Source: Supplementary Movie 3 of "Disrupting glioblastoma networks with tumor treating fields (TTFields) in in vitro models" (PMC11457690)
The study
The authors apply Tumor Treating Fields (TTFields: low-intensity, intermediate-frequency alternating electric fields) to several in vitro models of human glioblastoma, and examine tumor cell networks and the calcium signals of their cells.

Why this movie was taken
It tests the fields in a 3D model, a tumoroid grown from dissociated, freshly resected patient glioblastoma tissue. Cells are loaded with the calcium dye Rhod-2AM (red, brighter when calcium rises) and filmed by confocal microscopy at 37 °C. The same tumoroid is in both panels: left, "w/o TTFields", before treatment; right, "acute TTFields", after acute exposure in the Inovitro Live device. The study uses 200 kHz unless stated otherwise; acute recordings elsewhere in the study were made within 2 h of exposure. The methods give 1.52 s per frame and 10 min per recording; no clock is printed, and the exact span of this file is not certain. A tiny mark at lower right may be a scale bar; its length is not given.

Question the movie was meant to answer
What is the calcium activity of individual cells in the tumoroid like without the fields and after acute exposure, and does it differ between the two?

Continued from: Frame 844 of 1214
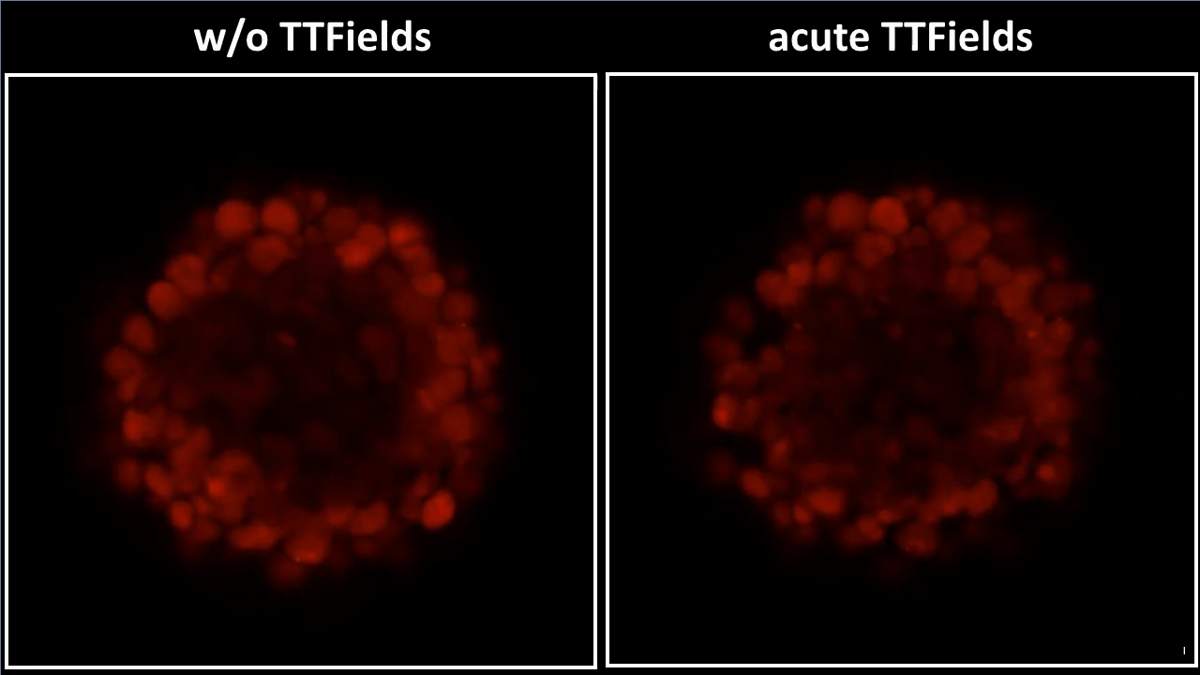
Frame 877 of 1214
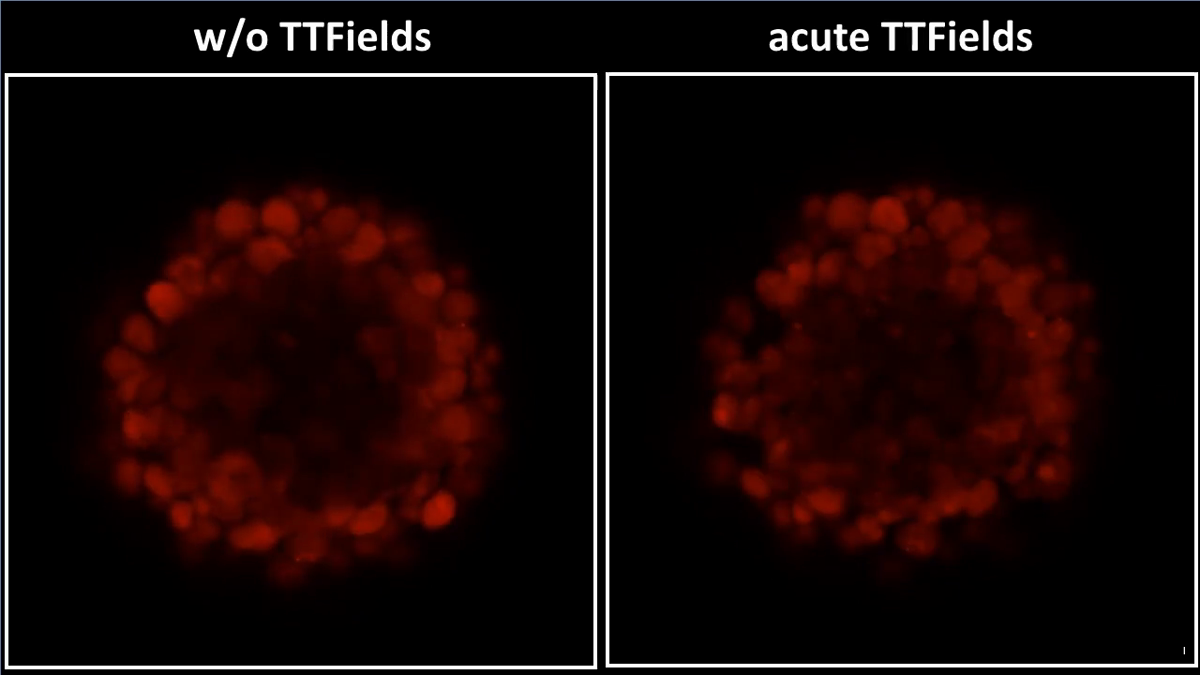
Before exposure, the core flashes first: around a small bright spot, a diffuse area covering about a tenth of the sphere's cross-section rises and is gone within about six movie frames, or 4 s. This second deep event, so soon over, suggests that core cells take part in brief shared signals, although some of the haze may come from cells outside the focal plane.

In the rim, several cells clear their calcium while others start to fire. The lower-left group and the bottom-tip cell lose most of their excess within about 20 movie frames, as pumps probably return calcium to the stores or out of the cell. The upper-right group peaks and subsides without visibly recruiting further neighbours. A cell on the right part of the bottom rim, one of the pair that fired earlier, flares and loses most of its rise within about 15 frames, while an upper-left rim cell rises at a similar time and is still elevated at the end. The shared onset across such a distance is probably coincidental. Their different durations suggest cell-to-cell differences in calcium release, entry or clearance.

After exposure, the lower-right inner patch is in the pause between its transients and no other cell clearly fires.

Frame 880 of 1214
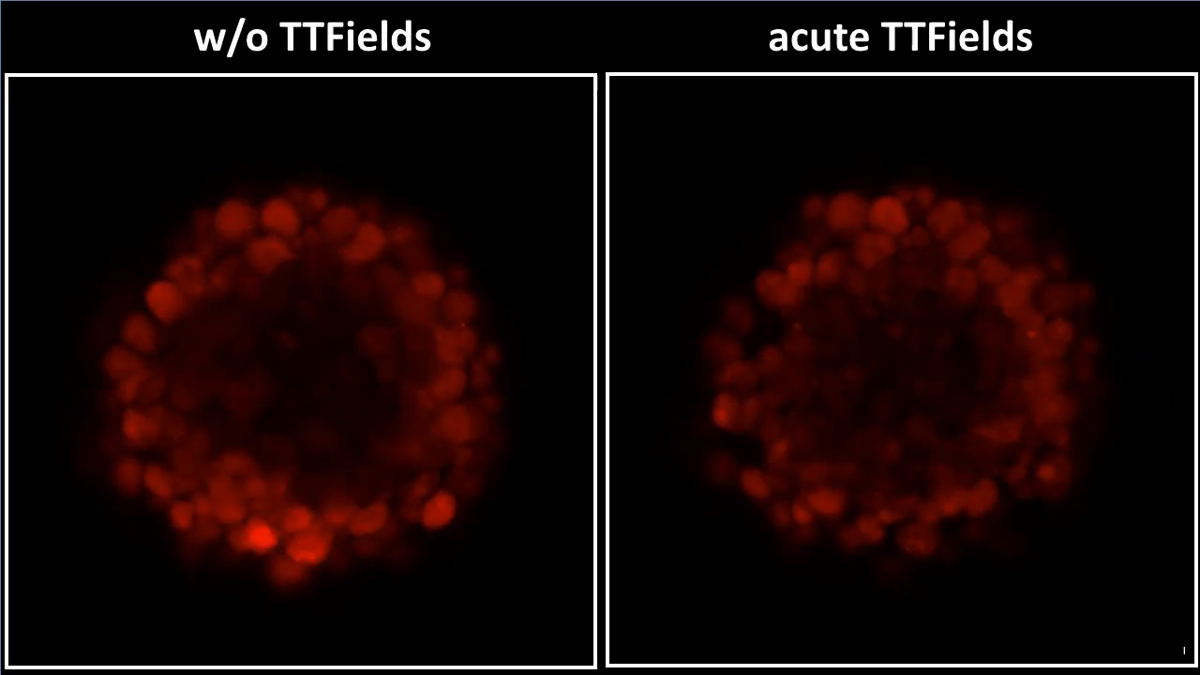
Before exposure, several adjoining cells along the bottom and lower-left rim fire almost together, the largest single jump so far. A bottom-rim cell shows the strongest Rhod-2 rise, nearly doubling; the bottom-tip cell more than doubles, neighbours brighten clearly, and cells just inside the lower left rise less. About a tenth of the sphere's cross-section takes part. The rest of the sphere barely changes, so a general focus shift is unlikely.

The rise takes at most three movie frames, about 2 s or one to two acquisition steps, so no leader can be resolved. That is faster than the apparent relays at the top rim, which took tens of seconds per cell, and resembles the abrupt shared events seen earlier at the upper left and in the core. The tumoroid thus seems to have a recurring type of burst that can start at different places. Tight gap-junction coupling, spreading depolarization or a shared trigger such as released ATP could recruit a patch this quickly. Because this region was active shortly before, some cells probably recover excitability within tens of movie frames.

After exposure, no cell changes visibly in so short a step. The rhythmic lower-right patch rises gradually and in one place, and no comparably abrupt, wide event has appeared there.

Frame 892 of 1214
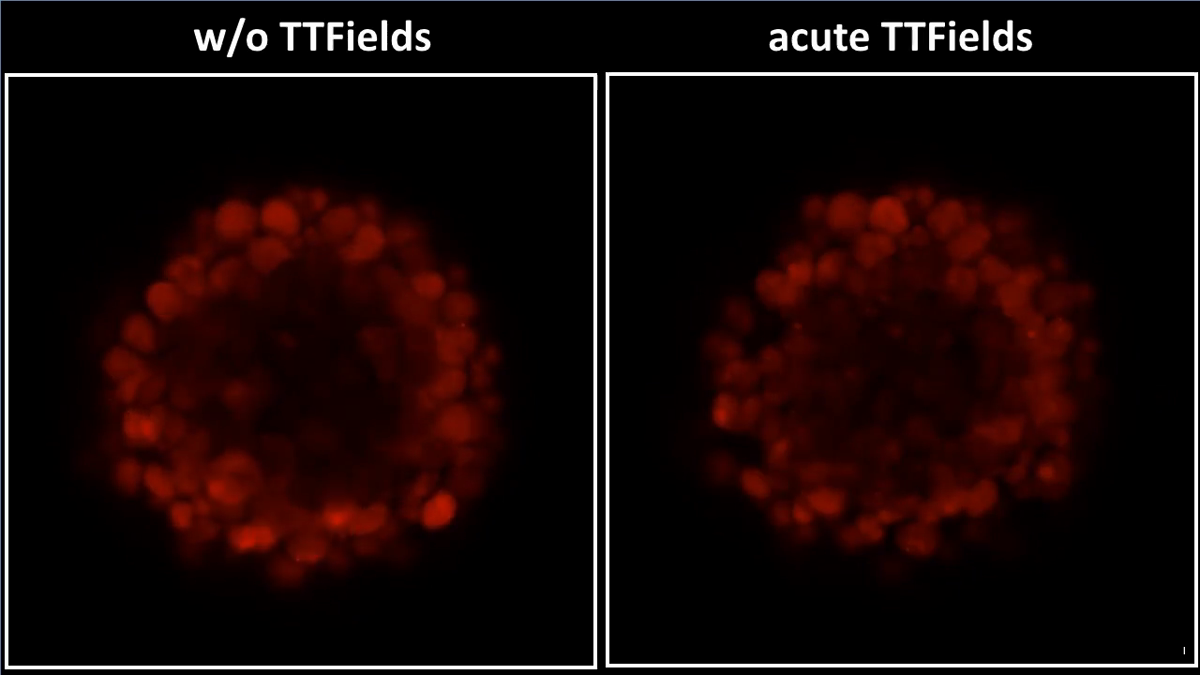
Before exposure, the bottom-rim group ends its shared calcium event while activity appears at its margins, as if the signal spreads before dying out. The bottom cells lose some 80 percent of their Rhod-2 excess within about 12 movie frames, or 8 s, as pumps probably clear their calcium. The next cell toward the right along the bottom rim brightens within about three frames of the group event and is still elevated at the end. A rounded cell at the lower left peaks later, while its neighbours fall.

The fast core and delayed edge fit tight local coupling followed by slower IP3 or ATP signalling, and these two neighbours are the best candidates for such recruitment. The left-flank cell and the deeper cell inward of it also rise together, but they last did so about 40 s earlier, so they are probably following their own rhythm.

After exposure, the lower-right inner patch is climbing toward another transient and is about half-way up by the end, more gradually than in its earlier events. No group burst appears there.

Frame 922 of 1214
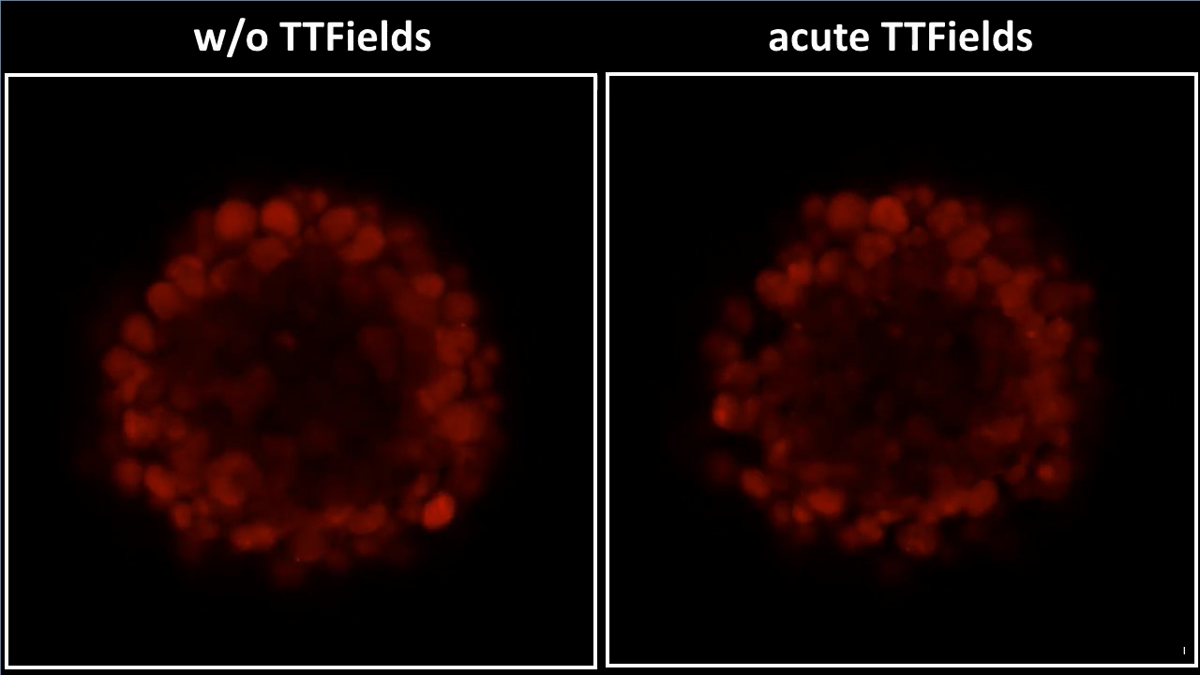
Before exposure, the bottom-rim cells end their shared calcium event without restarting it. Most of their remaining Rhod-2 excess is gone within about 10 to 15 movie frames, and the right-hand neighbour, recruited later, also falls. The left-flank cell and the inner left cell decline over a similar time, as does the rounded lower-left cell that had stayed high. This fits pumps clearing calcium faster than stores or channels supply it, possibly with a brief refractory period.

As the left-flank cell fades, its inner neighbour brightens modestly, which could be another short-range relay through gap junctions or ATP. A small part of the lower core also flashes near the end, and a top-rim cell is starting to rise. The bright lower-right rim cell has become brighter over several minutes rather than flashing, so its calcium, dye content or depth in the focal plane is changing slowly.

After exposure, the lower-right inner patch reaches the peak of its sixth transient about 8 s into the interval and then recovers, some 82 s after the fifth. It is again lower and broader than the first four. Its timing holds while its strength has declined, and no other cell clearly changes.

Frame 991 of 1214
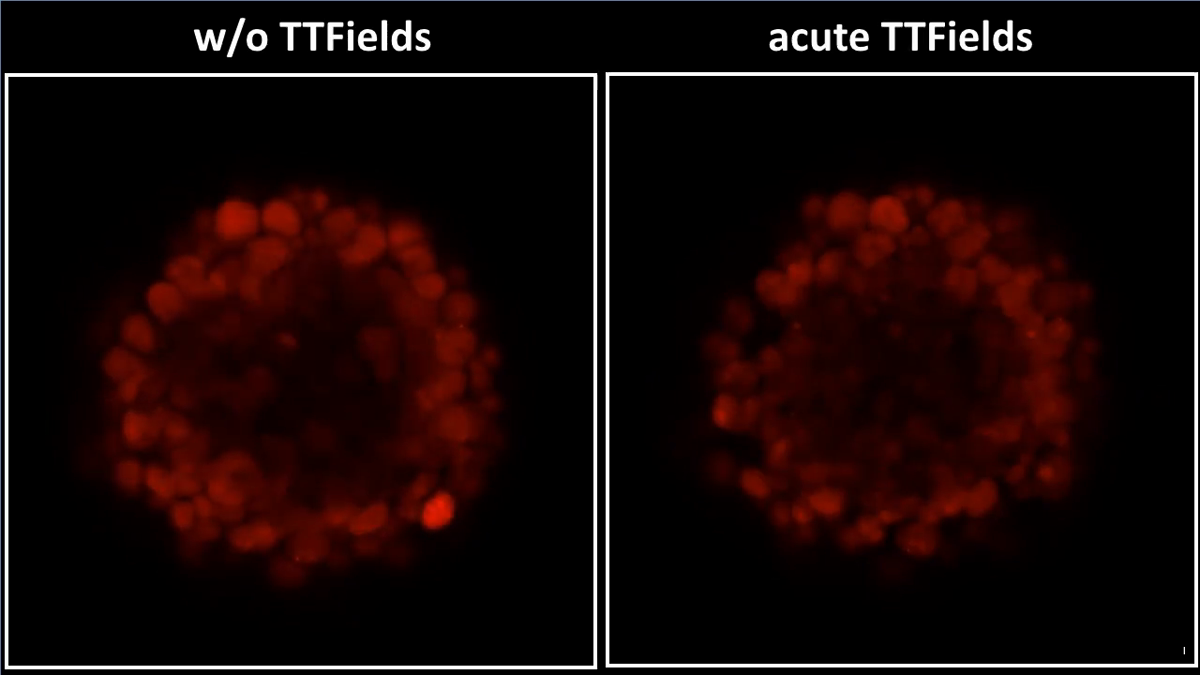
Before exposure, calcium activity again seems to travel clockwise through the upper-right group. A top-rim cell flares first, the cell on its inner side peaks as it falls, and the clockwise neighbour further along the rim is up by the end. From first flare to end this takes about 36 s, slow enough for IP3 or ATP signalling between neighbours. It is the fourth time that the outer cell has preceded this clockwise neighbour, so independent firing is becoming less likely. The inner cell fires about 80 s after its last transient, keeping its regular pace.

Upper-left, lower-left and left-flank cells also fire at different times. A cell on the right part of the bottom rim then flares and loses most of its rise within about 15 movie frames. As it falls, the bright lower-right rim cell climbs further, perhaps recruited by it, perhaps continuing its own slow rise. By the end, the upper-left part of the top rim is rising, and a patch of inner cells just beneath it brightens abruptly, the start of another shared event.

After exposure, the lower-right inner patch rests between transients and no cell clearly fires, while the unexposed tumoroid shows no sign of running down.

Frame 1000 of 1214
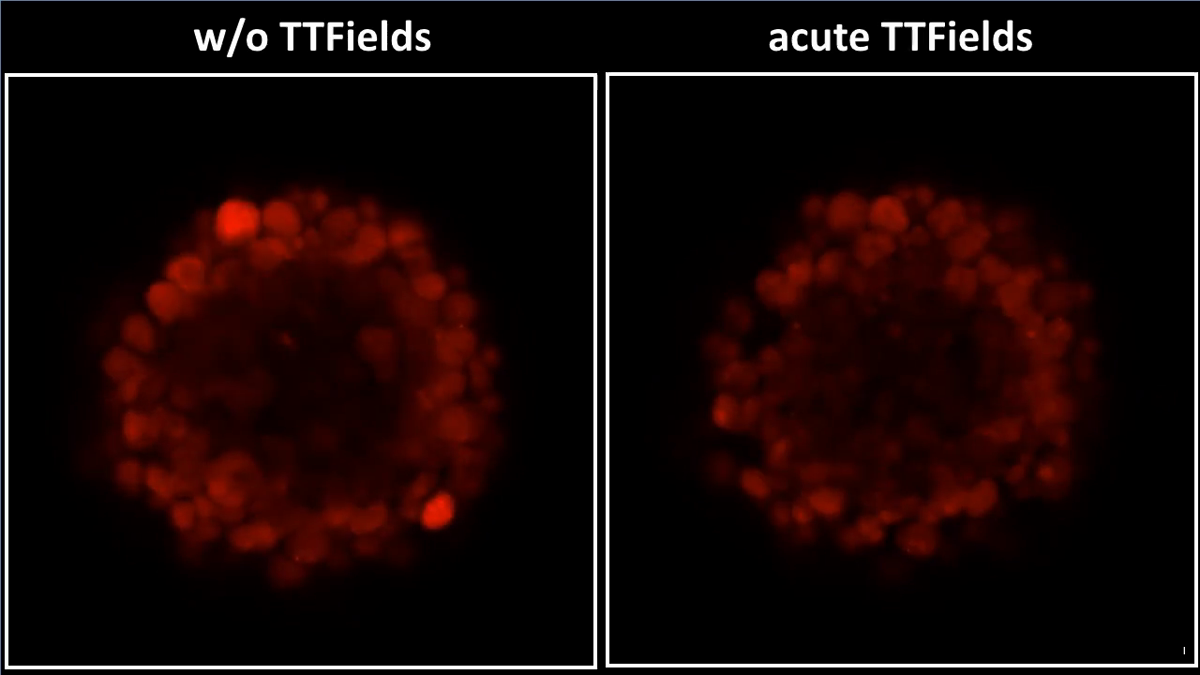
Before exposure, the upper-left quarter of the tumoroid bursts into activity, the widest event of the recording so far. The inner cells that had just brightened are joined within three movie frames (2 s) by a wedge-shaped stretch nearer the rim, which doubles its Rhod-2 signal, by upper-left rim cells and by deeper tissue, until about a fifth of the sphere's cross-section is raised. Most of it has dropped back within about six more frames, or 4 s. The order, inner cells first and rim cells after, shows the signal moving outward from a source inside the rim.

The large outer cell on the top rim was already rising and keeps climbing, to be highest at the end, so the burst may have boosted it but did not start its rise. Much of this territory also fired together some 7 min earlier, so it remains excitable and perhaps tightly coupled. A burst of released ATP or spread through gap junctions could recruit it this quickly; some of the deep haze may be light from cells out of focus.

The lower-right rim cell stays high, so its rise is sustained. After exposure, no cell visibly fires, and nothing like this burst has appeared there.

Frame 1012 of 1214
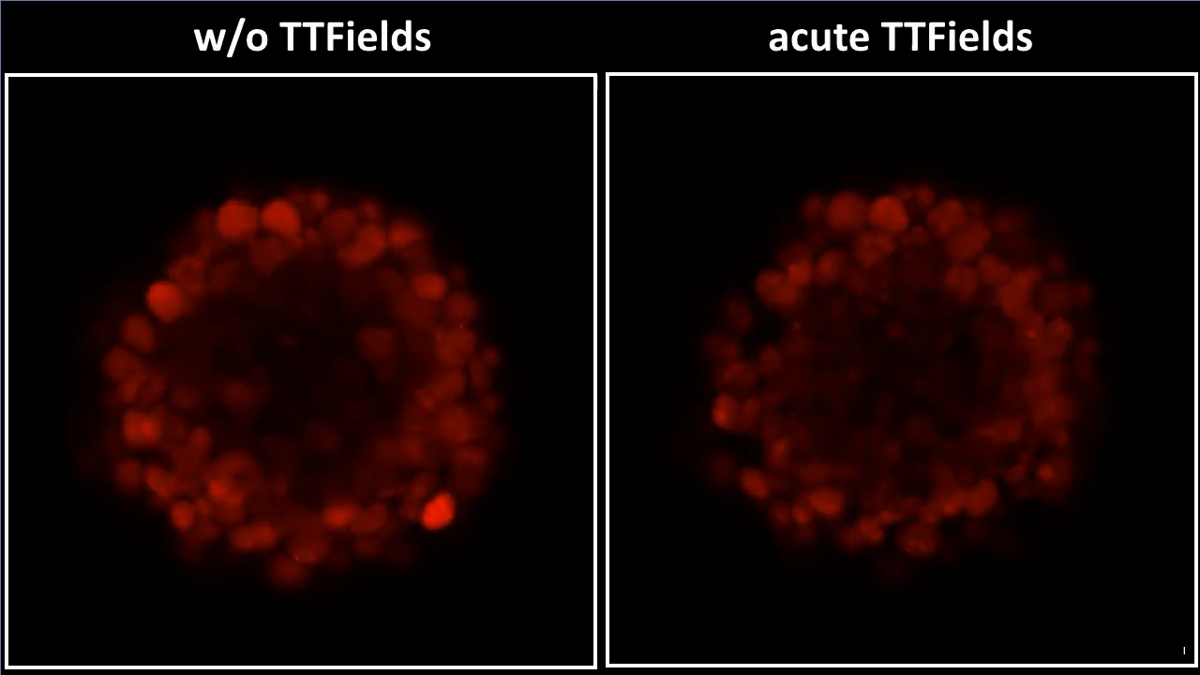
Before exposure, calcium activity moves between cells in the rim, and a new patch fires at the lower right, inside the rim. The large outer cell at the upper-left part of the top rim passes its peak and falls steadily, while its clockwise neighbour brightens and stays up. At the upper-left rim, the cell that had begun to fade drops further as its counterclockwise neighbour rises. Signals thus appear to leave the spent burst in both directions around the sphere, as expected if it recruits cells on each side, although chance overlap remains possible.

The lower-right inner tissue brightens within three movie frames over about 6 percent of the cross-section, and a bottom-rim cell steps up at the same moment. This is another abrupt shared event, small and far from the first. A left-flank rim cell and the deeper cell inward of it also rise together, in their usual rhythm. The small spot in the core fades. The lower-right rim cell remains high, suggesting prolonged calcium entry or release, slow clearance, or a cell entering the focal plane.

After exposure, the lower-right inner patch is still near rest, and no cell clearly fires.

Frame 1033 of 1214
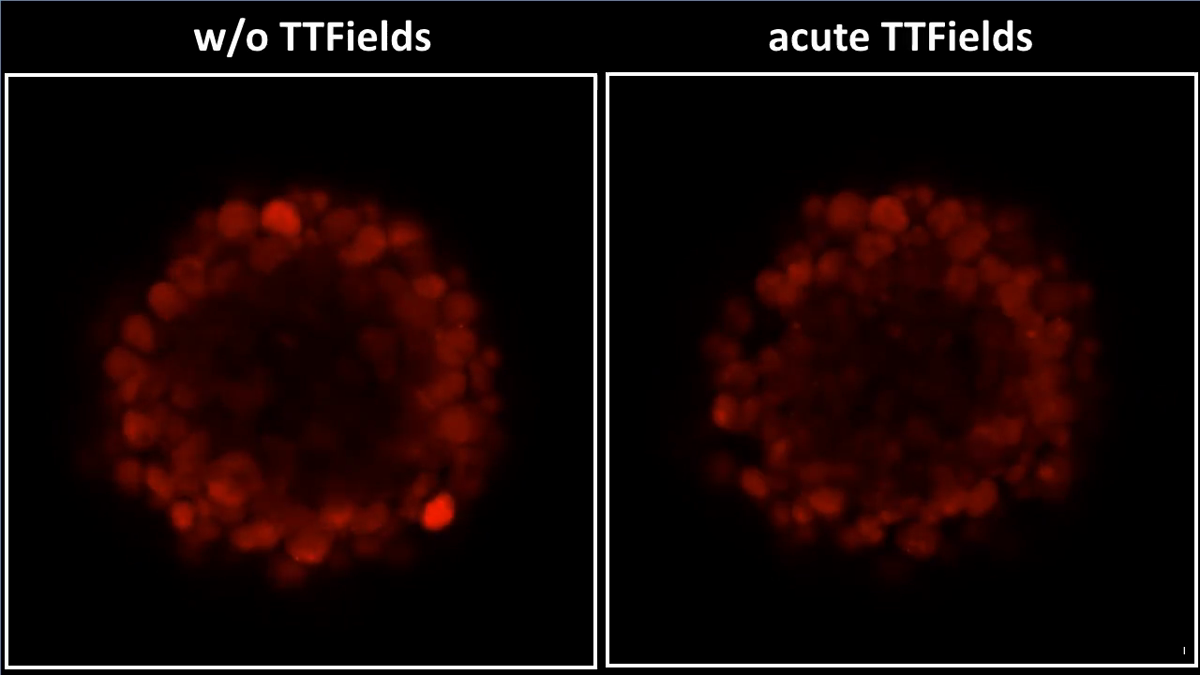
Before exposure, the tumoroid is mostly clearing calcium, and the two apparent handoffs in the rim go no further. At the upper-left rim, the cell that rose last loses most of its Rhod-2 excess within about 15 movie frames, or 10 s, without clearly raising its next neighbour. The large outer cell on the top rim also falls to near its resting level, while its clockwise neighbour climbs slightly and stays high; the cells beyond it remain quiet. The lower-right inner patch that had just fired fades as well. The signals probably weaken after one or two cells, or meet neighbours that are refractory or poorly coupled.

The left-flank rim cell and its deeper partner soon decline too. Along the bottom, the tip cell rises and holds its calcium while its inner neighbour fades, perhaps another handoff. The lower-right rim cell stays high, so its calcium entry or release is probably sustained.

After exposure, the lower-right inner patch begins its next rise and is clearly raised by the end, once more with a slow climb. No other cell clearly fires.

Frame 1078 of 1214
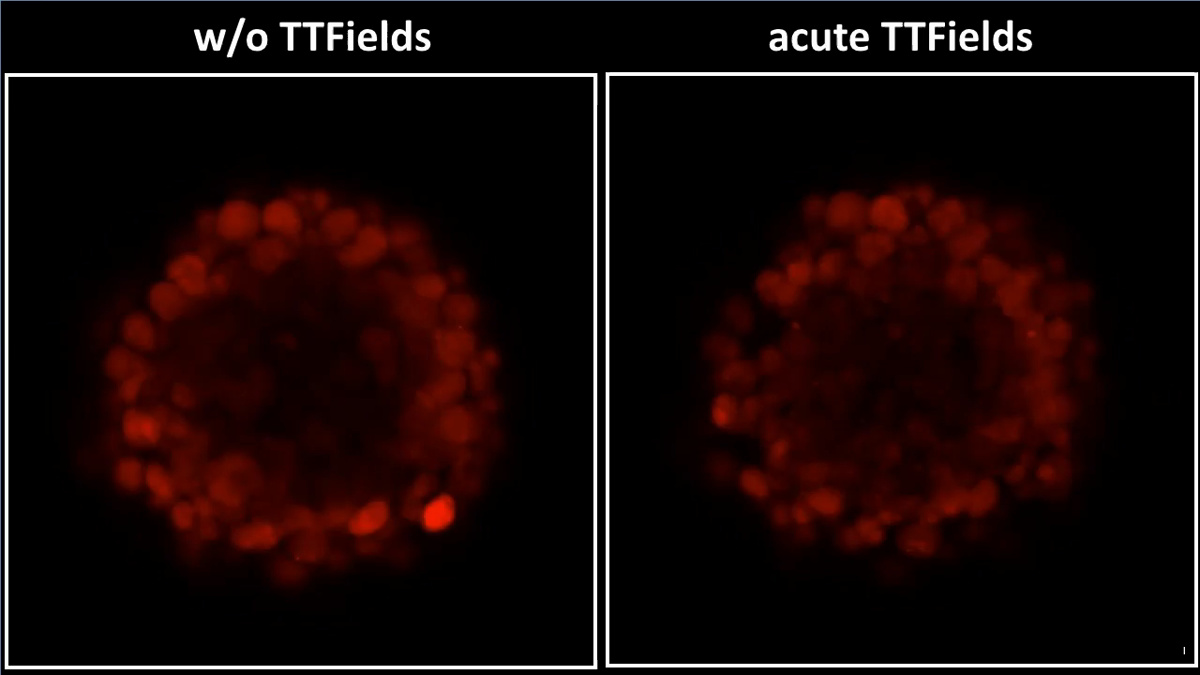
Before exposure, the tumoroid passes through a quieter stretch and then restarts at several separate rim sites. Over about 20 movie frames, or 13 s, the top-rim cell that had stayed high and the bottom-rim cell that held its calcium both lose much of their Rhod-2 excess, so pumps probably overtake release or entry. Meanwhile a right-flank cell rises modestly and fades, and a deep left cell flashes.

By the end, the cell on the right part of the bottom rim flares again within about seven frames, while the left-flank rim cell, on its usual interval of about 40 s, and, more weakly, an upper-left rim cell brighten. These sites are far apart, which favours independent initiation. The bottom-rim cell's repeated firing means its stores refill, or its channels recover. The nearby lower-right rim cell has stayed high throughout, so its sustained calcium alone does not time that flare.

After exposure, the lower-right inner patch completes its seventh transient, about 90 s after the sixth, and returns to rest within some 15 s. Seven events spaced 82 to 95 s apart are far more even than chance, so this small group behaves like a pacemaker. Its last three transients are weaker and about half as long again as its first four. No other cell clearly fires.

